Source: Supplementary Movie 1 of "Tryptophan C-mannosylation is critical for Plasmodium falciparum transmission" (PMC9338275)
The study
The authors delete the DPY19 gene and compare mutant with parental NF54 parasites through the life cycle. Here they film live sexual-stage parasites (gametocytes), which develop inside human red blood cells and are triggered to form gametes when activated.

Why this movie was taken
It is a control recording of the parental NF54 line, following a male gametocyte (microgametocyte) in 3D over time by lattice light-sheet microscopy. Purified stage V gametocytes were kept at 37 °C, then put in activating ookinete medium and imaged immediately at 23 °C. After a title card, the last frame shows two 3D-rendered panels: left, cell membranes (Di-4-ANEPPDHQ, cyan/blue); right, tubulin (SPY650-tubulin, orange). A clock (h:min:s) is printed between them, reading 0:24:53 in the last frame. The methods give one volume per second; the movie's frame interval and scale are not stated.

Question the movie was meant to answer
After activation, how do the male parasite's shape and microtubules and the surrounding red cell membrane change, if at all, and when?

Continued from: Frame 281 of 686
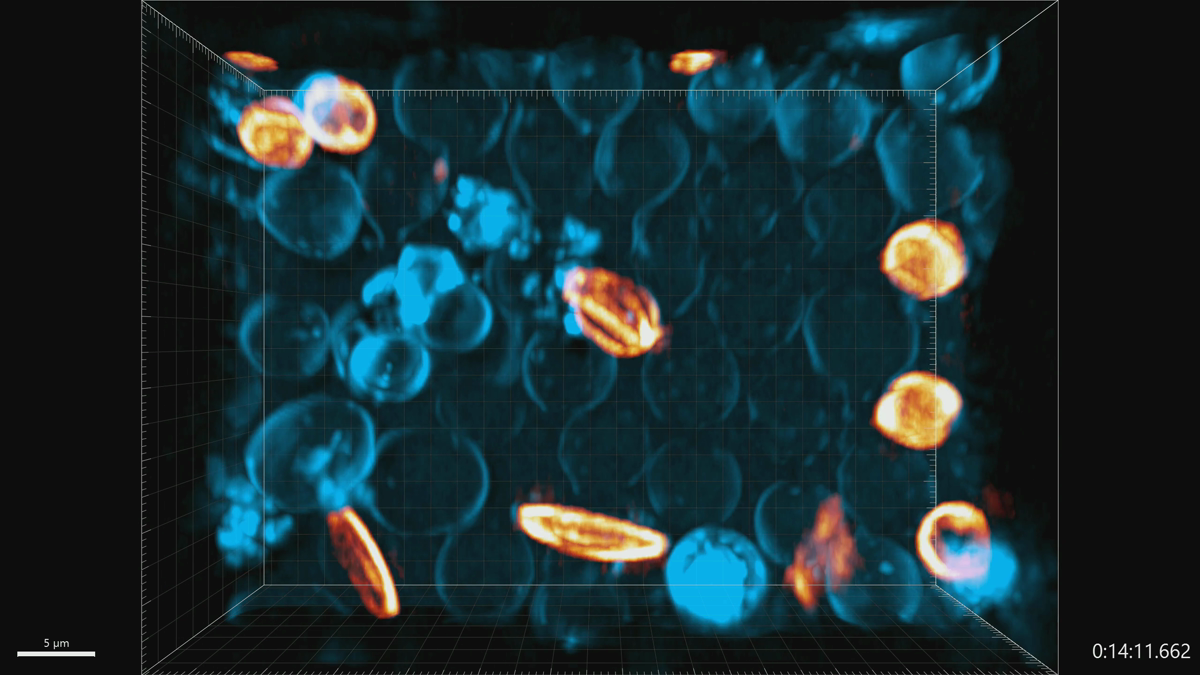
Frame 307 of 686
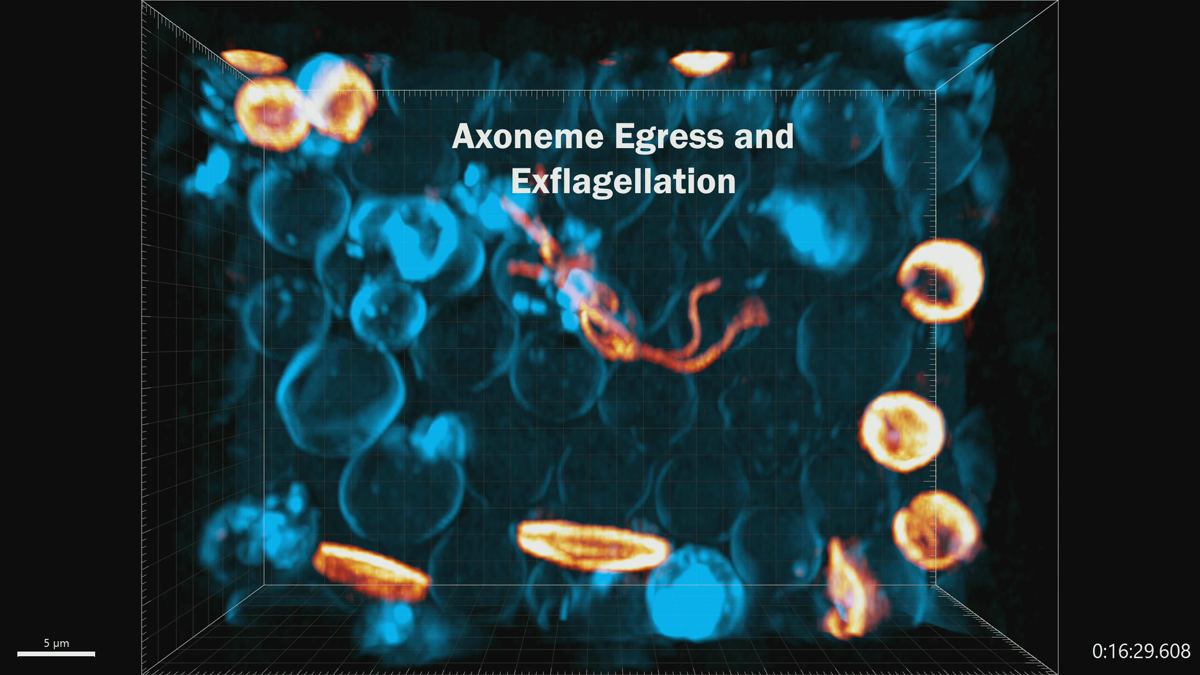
The male exflagellates: its axonemes, held inside until now, push out through both ends of the cell. Prongs of SPY650-tubulin project past the membrane clump from about 14:42, while the body is still an angular spindle; the far pole forks at about 15:11 and bears two short strands by 15:23. By 16:29 these two are curved, the longer about 10 µm, and at least two more extend beyond the clump. The body thins, dims and keeps a looped filament, so prebuilt axonemes are probably mostly uncoiling outward, driven by dynein-based sliding, rather than growing anew. Their changing curvature fits active bending, although beats cannot be resolved.

Exit from the same two poles where the bundles converged supports an outward push along their length. In other work, axonemes swim out basal body first and each drags a haploid genome into its gamete (PMC8789139); DNA is unlabelled here. No gamete has visibly detached, and the clump stays attached.

The blurred tubulin mass near the membrane-stained cell resolves by about 15:11 into a pointed cell with tubulin-lined edges, a gametocyte drifting into view. The other neighbours keep their shapes and tubulin-rich rims.

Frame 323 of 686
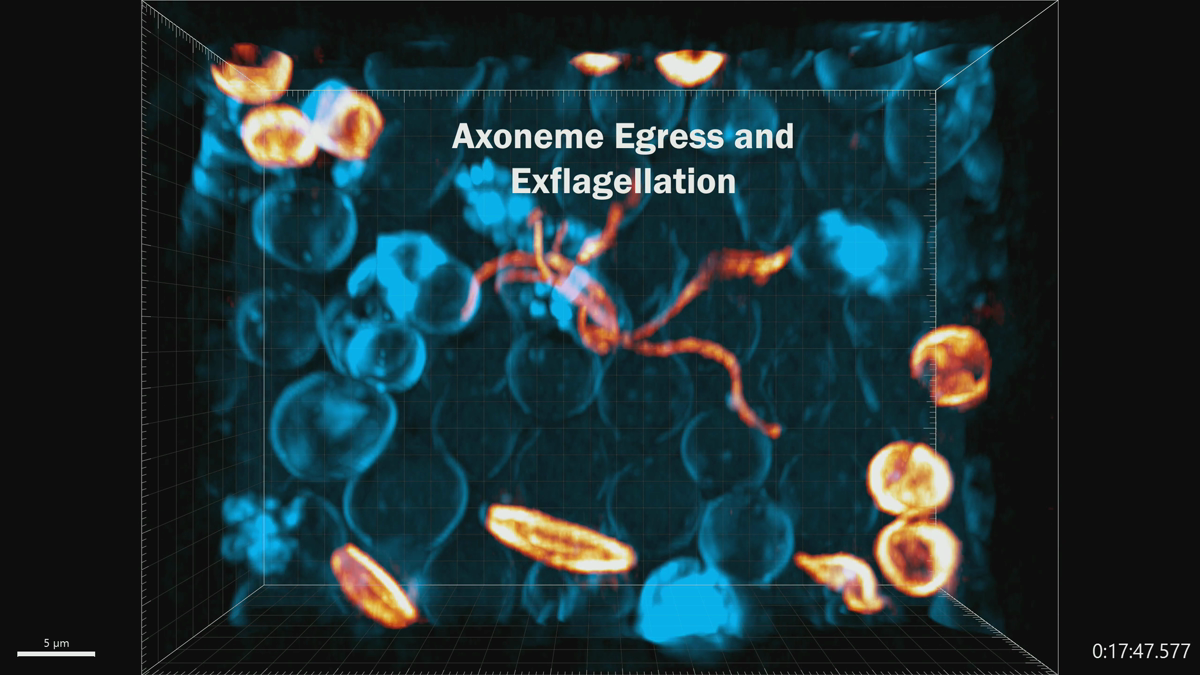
The male keeps exflagellating: its emerging gametes free more of their length while still anchored to the body. The two far-pole strands reach roughly 13-14 µm by 17:47, against about 10 µm for the longer one at 16:29, and at least four strands now splay out past the membrane clump, giving at least six altogether. The remaining body is narrow and looped, as expected if dynein-driven bending keeps pulling stored axonemes outward.

The flagella sweep between widely different positions, and their split, ghosted outlines at 16:59 show motion during a single volume. Activity becomes uneven: at 17:47 the upper strand's tip is smeared, while the lower one has kept its curve since 17:29, bent where it meets a Di-4-ANEPPDHQ-rich bead on the edge of a red cell. It may be pausing or stuck there; in other work emerging gametes adhere to neighbouring red cells (PMC8853644).

At 16:41 a broken tubulin trail roughly one gamete long crosses toward a pointed neighbour, then disappears. It is probably a fast free gamete from another male, since this male keeps both far-pole strands. That neighbour looks curled from 16:59, through bending or turning.

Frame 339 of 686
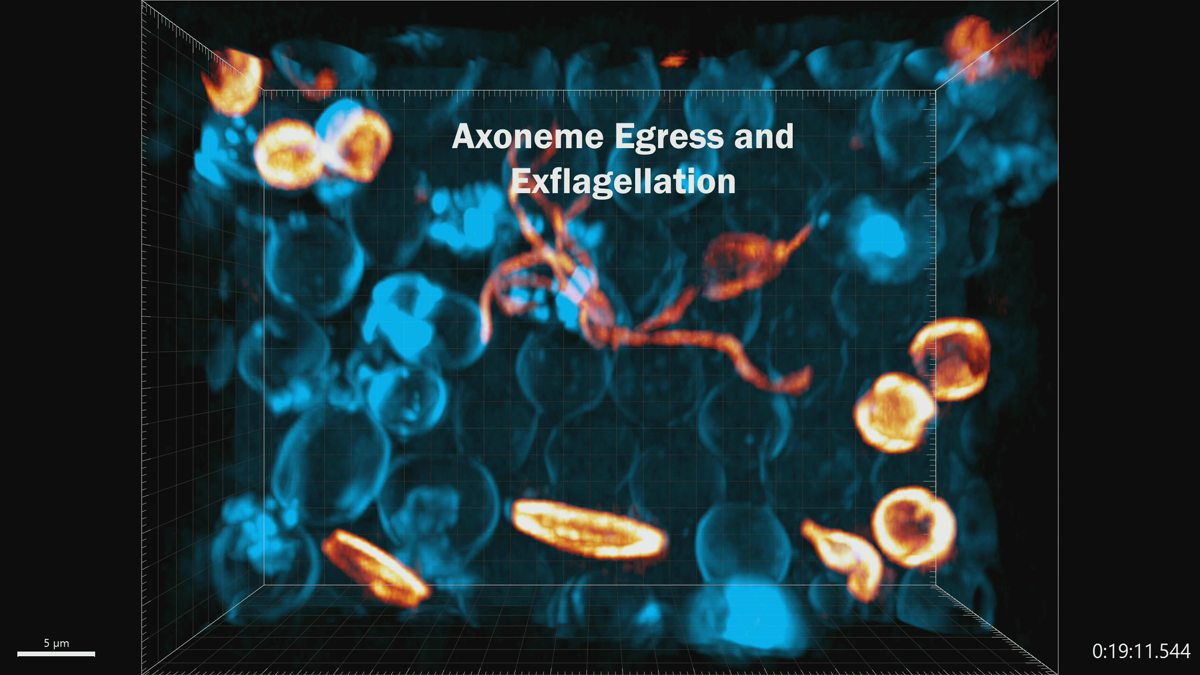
The male is still exflagellating, and its two far-pole gametes behave very differently. The upper one beats vigorously: its SPY650-tubulin trace is kinked at 17:59, broken at 18:23, a smooth wave at 18:35 and a streaky oval about 5 µm across at 19:11. That oval is probably a flagellum sweeping or looping during one volume, rather than a new cell, since it has no distinct membrane outline. When smooth, this strand traces roughly 14-16 µm, near a microgamete's known length, so its axoneme is probably almost fully outside and held mainly at its inner end.

The lower gamete stays about 14 µm long with nearly the same bend, close to the membrane-rich bead on the red cell's edge; only its tip lifts and hooks. Its dynein may be inactive or its outer part stuck there, which is hard to separate here. Several strands still emerge beside the membrane clump, and none visibly detaches.

The curled neighbour keeps its bend throughout, favouring real bending over turning. The elongated gametocyte remains unrounded, and the round cells turn their tubulin-poor pockets in and out of view.

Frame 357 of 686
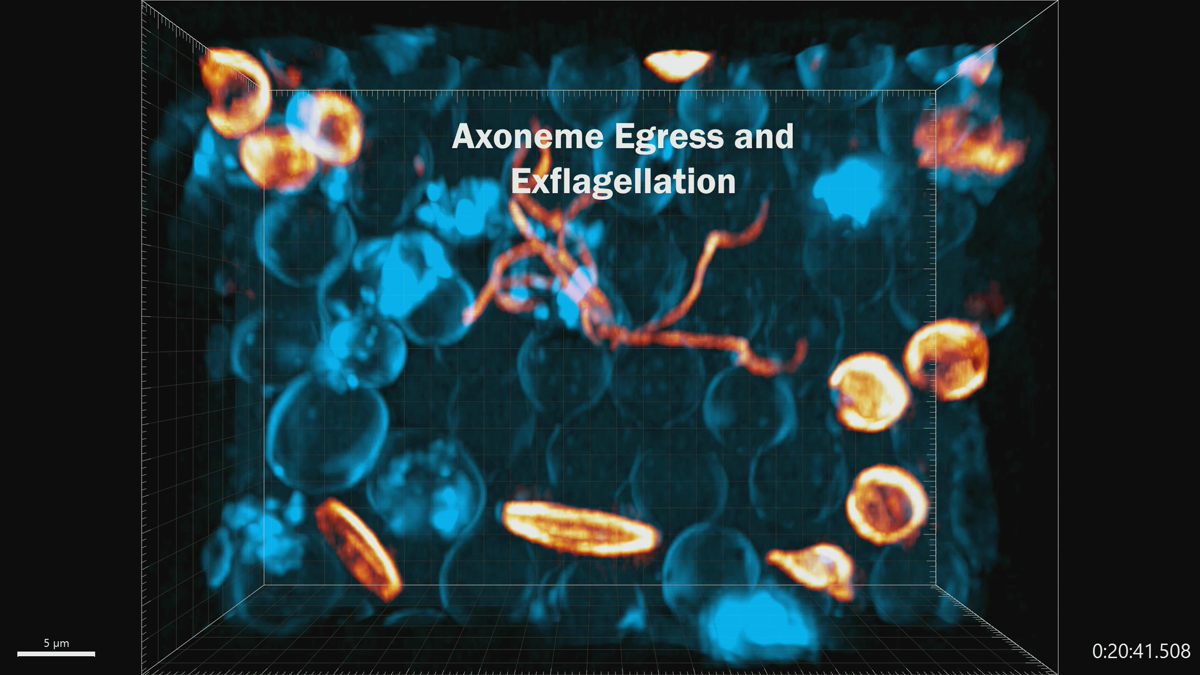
The male is still exflagellating, and its emerging gametes remain anchored. The upper far-pole gamete resolves from the streaky oval at 19:11 into one SPY650-tubulin strand by 19:23, supporting my reading that the oval was a sweeping flagellum. It is gently curved until 19:41, strongly S-shaped and about 16 µm long at 19:59, then sharply bent at 20:41. The changing bends fit dynein-driven bending by a nearly fully emerged axoneme, but its crisper outline suggests slower or intermittent beating. The beat rate cannot be read at this sampling.

The lower gamete keeps its inner half and mid-length bend while its tip curls further, so that tip probably retains some activity, although passive pushing is possible. Strands beyond the membrane clump shift only slightly.

A ragged, streaky tubulin mass at the volume's edge keeps changing outline, unlike the smooth-rimmed neighbours. It is about as wide as a rounded gametocyte and no strand clearly extends outside it, so it is probably another male whose axonemes are still coiled inside, blurred as it moves, although flagella beating close to the body are possible. The curled neighbour now looks shorter and more compact, so turning may contribute more than I allowed.

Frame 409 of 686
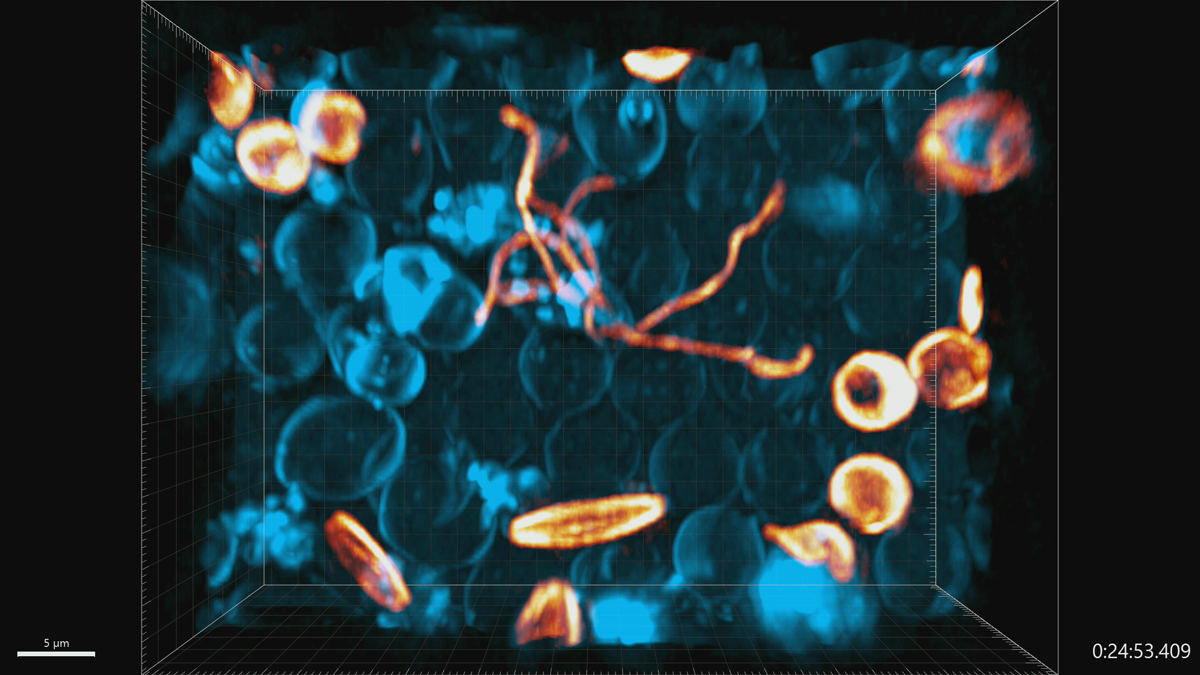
The male is still exflagellating at 24:53, but its gametes remain attached and bend without clearly gaining length. The upper far-pole gamete goes from S-shaped at 21:59 to nearly straight at 22:47, sharply hooked at 23:35 and almost straight again at 24:17, so its axoneme probably still bends actively; passive drag would less easily produce such reversals. One strand beyond the membrane clump loses its zigzag by 22:47 and then barely changes, perhaps because its dynein is inactive or its tip is held.

The lower gamete opens its hook only beyond the mid-length bend, where the small Di-4-ANEPPDHQ-rich bead that it met on a red cell's edge at 17:29 stays until about 24:23. That favours local sticking to membrane over a wholly inactive axoneme.

The tubulin mass at the volume's edge alternates between parallel arcs and rings, some around a membrane-rich core, within a body about 6-7 µm across. That fits another male with axonemes still coiled inside as it tumbles, although flagella circling close to the body are not excluded. The elongated gametocyte and tubulin-rimmed round cells only turn, so their developmental state appears unchanged.

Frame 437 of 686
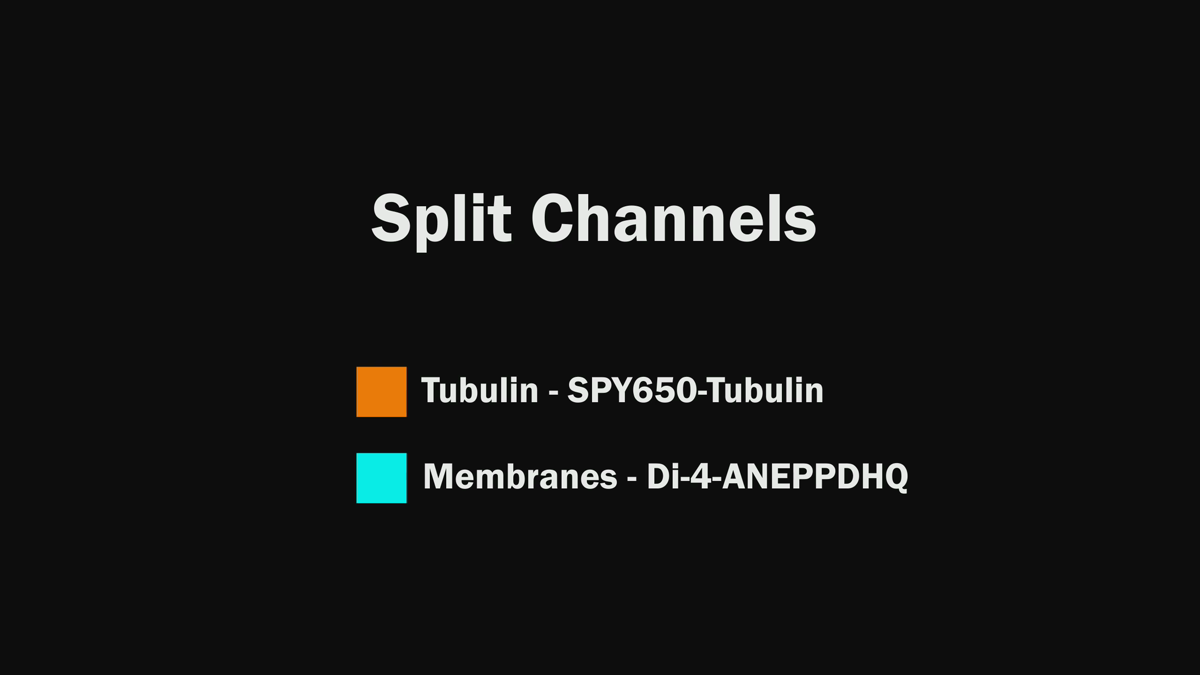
The male does nothing new here: the recording ends at 24:53 with its gametes still attached, and the stillness that follows is a held image, with the clock stopped, not flagella ceasing to beat. The endpoint is therefore a male about ten minutes into emergence, with long flagella out on both sides of a shrunken body. No gamete has been seen to detach from it, so whether release fails or only comes later is unknown.

The title card announces the same two dyes shown separately, which probably means a replay of this male rather than later biology. Di-4-ANEPPDHQ alone could test whether the beaded sphere beside the male is its abandoned red cell membrane and when that membrane opened. It could also test whether a membrane bead tethers the lower gamete. SPY650-tubulin alone could show when the first axonemes appear and where they converge, without membrane signal overlying them.

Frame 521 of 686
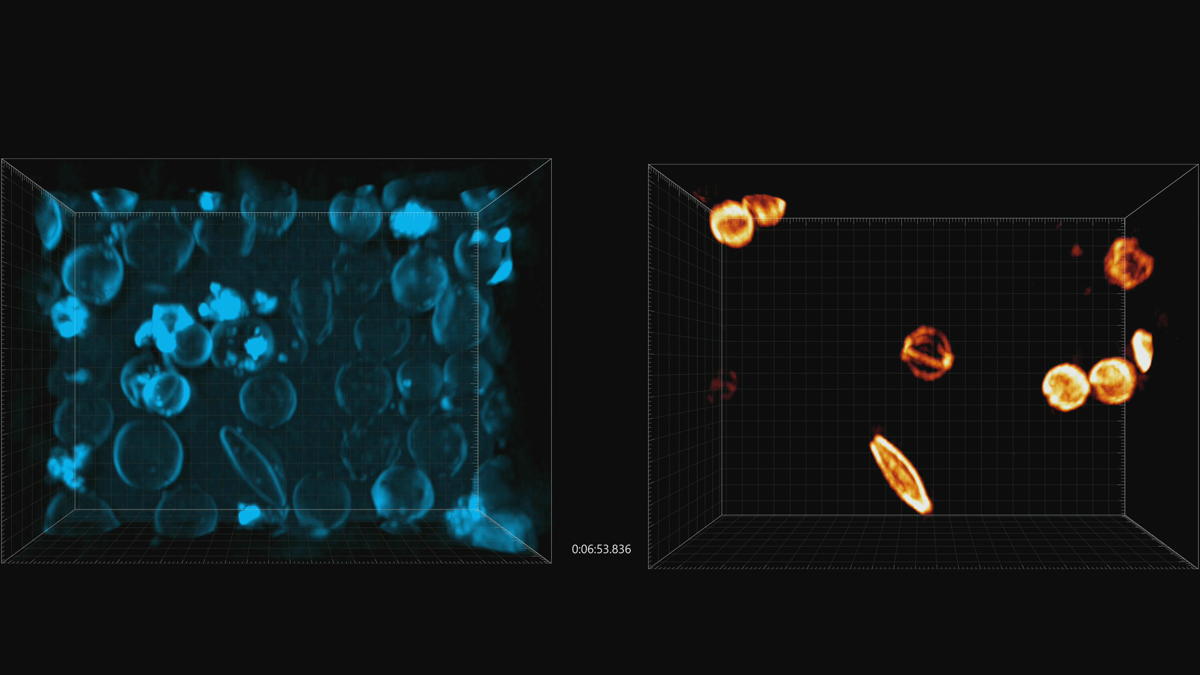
The replay shows this male's first seven minutes again, and with the dyes apart, egress and axoneme assembly read more clearly. The tapered beaded cell at 0:00 becomes two bodies by 1:42: a sphere full of Di-4-ANEPPDHQ-rich beads and, touching its clump, a dim, smoother body. The SPY650-tubulin lies over the dim body and not the beaded sphere, supporting my reading that the sphere is the abandoned red cell membrane. It stays round to 6:54, so it is a persisting ghost; its beads are probably fragments of vacuole or host membrane.

Tubulin alone goes from no signal to one small rod-like patch by about 1:24-1:42, a ring of short pieces at 3:24, criss-crossed arcs at about 5:12, then hoops that meet at two bright poles by 6:54. A single starting patch suits either the first mitotic spindle, with basal bodies gathered at its ends (PMC8853644), or a cluster of new axonemes. Neighbours are already intensely labelled at 1:42, so this male probably lacked its cage by then, as reported for males 1-2 min after activation (PMC8789139), though dye access may differ between cells.

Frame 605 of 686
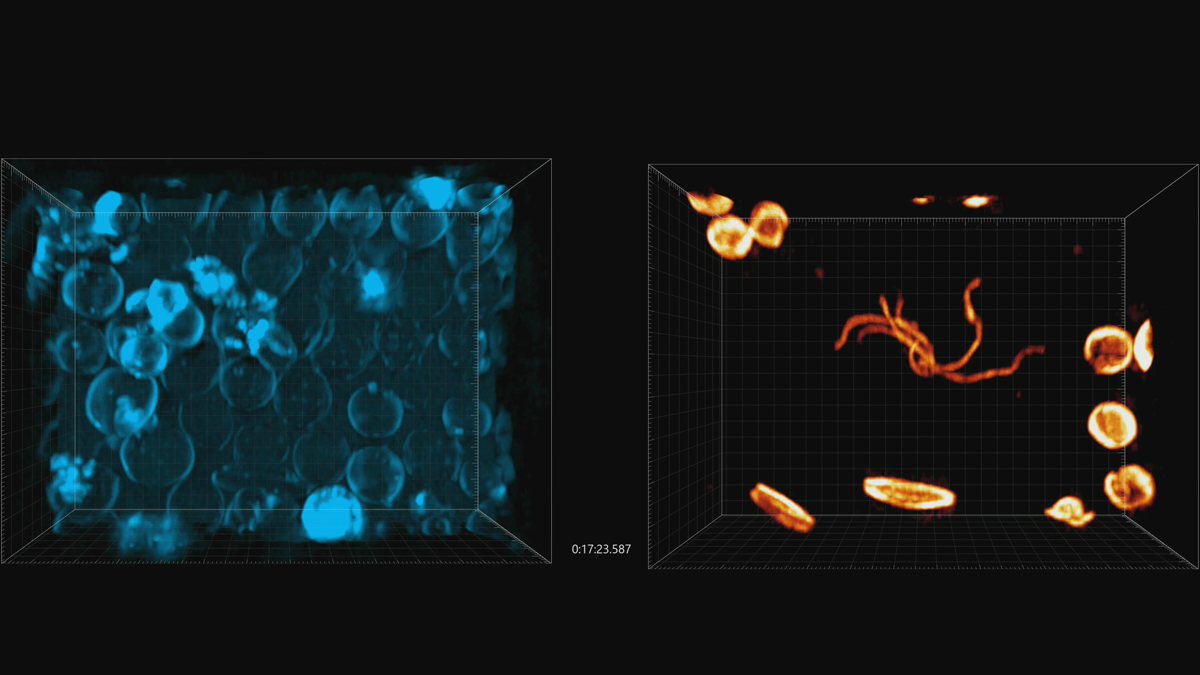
With the dyes separated, the male shows a long holding phase followed by rapid exflagellation. From 6:54 to 12:06 its SPY650-tubulin arcs stay inside, meeting at both poles while the cell slowly draws out along them. Their signal rises by about 40%, as the elongated neighbour's stays level, so assembly probably continues slowly. By 13:54 the body has lengthened, with a tubulin tuft at the far pole; prongs leave the clump-side pole from about 14:42, strands leave both poles by 15:23, and by 17:23 they are long and curved. At least six emerge, while the middle thins to a few loops. Tubulin is probably being redistributed outward as dynein bends the axonemes. Because the bundles converge at both poles before exit, gametes probably form with opposite orientations, as in the rodent parasite, whose axonemes coil in both directions (PMC10719364), though basal bodies are unlabelled here.

Di-4-ANEPPDHQ shows a small residual body still joined to the clump at 17:23, with no clear membrane along the flagella at this contrast.

The pointed gametocyte that drifted in blurred at 13:54 is sharp and curled by 17:23, with no sign of axonemes.

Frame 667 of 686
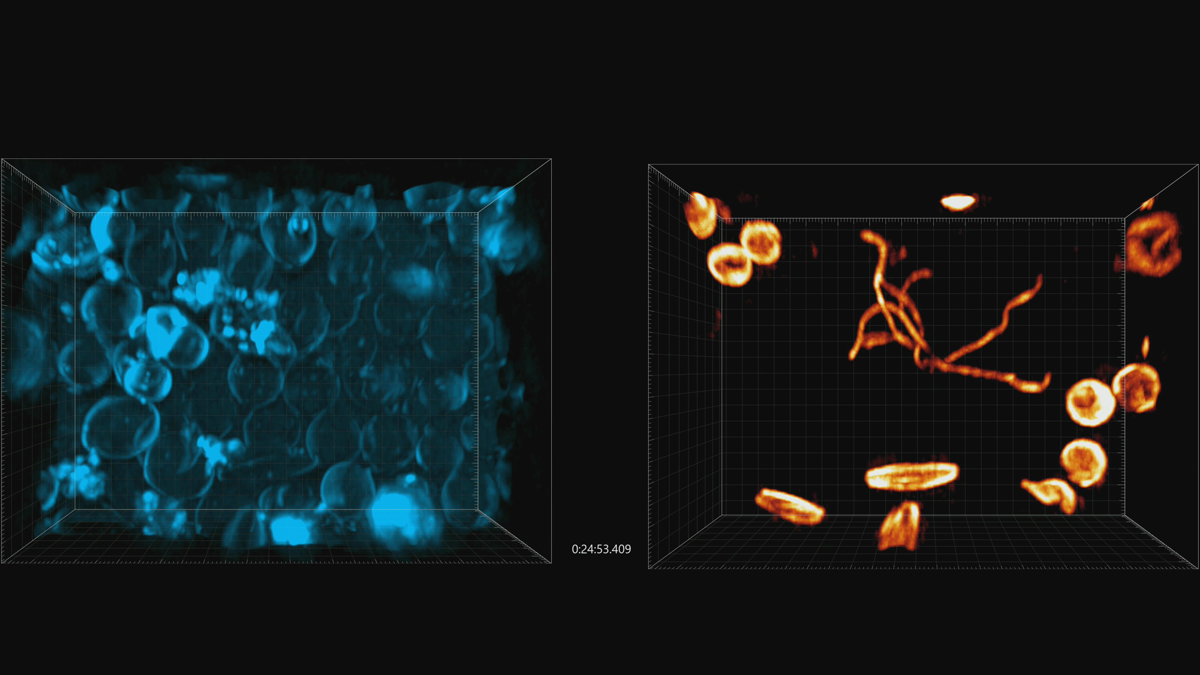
The male's exflagellation stalls between emergence and release. SPY650-tubulin alone shows the clump-side gametes swinging into a new splay between 17:23 and 18:35, then largely keeping it to 24:53. The upper far-pole gamete goes on changing its bends, and the lower one moves mainly at its tip. At least six flagella, probably seven, remain joined at the shrunken body, so dynein activity in some axonemes is probably not enough to free them. Gametes are known to leave basal body first (PMC8789139), so their trailing ends are probably what is held, by membrane or by entanglement.

Di-4-ANEPPDHQ shows the small, tapered residual body still attached to the clump, and the beaded ghost still round. The body does not visibly shrink further. The bead at the lower gamete's bend belonged to a red cell's edge before the gamete met it, so it is not shed gamete membrane; the bend stays with it for most of this time, which favours sticking to the red cell, although the bend outlasts it at 24:53. The brief membrane haze at 23:47 is not membrane release.

A gametocyte with lengthwise tubulin striations drifts into view at the end, as expected for a subpellicular cage.

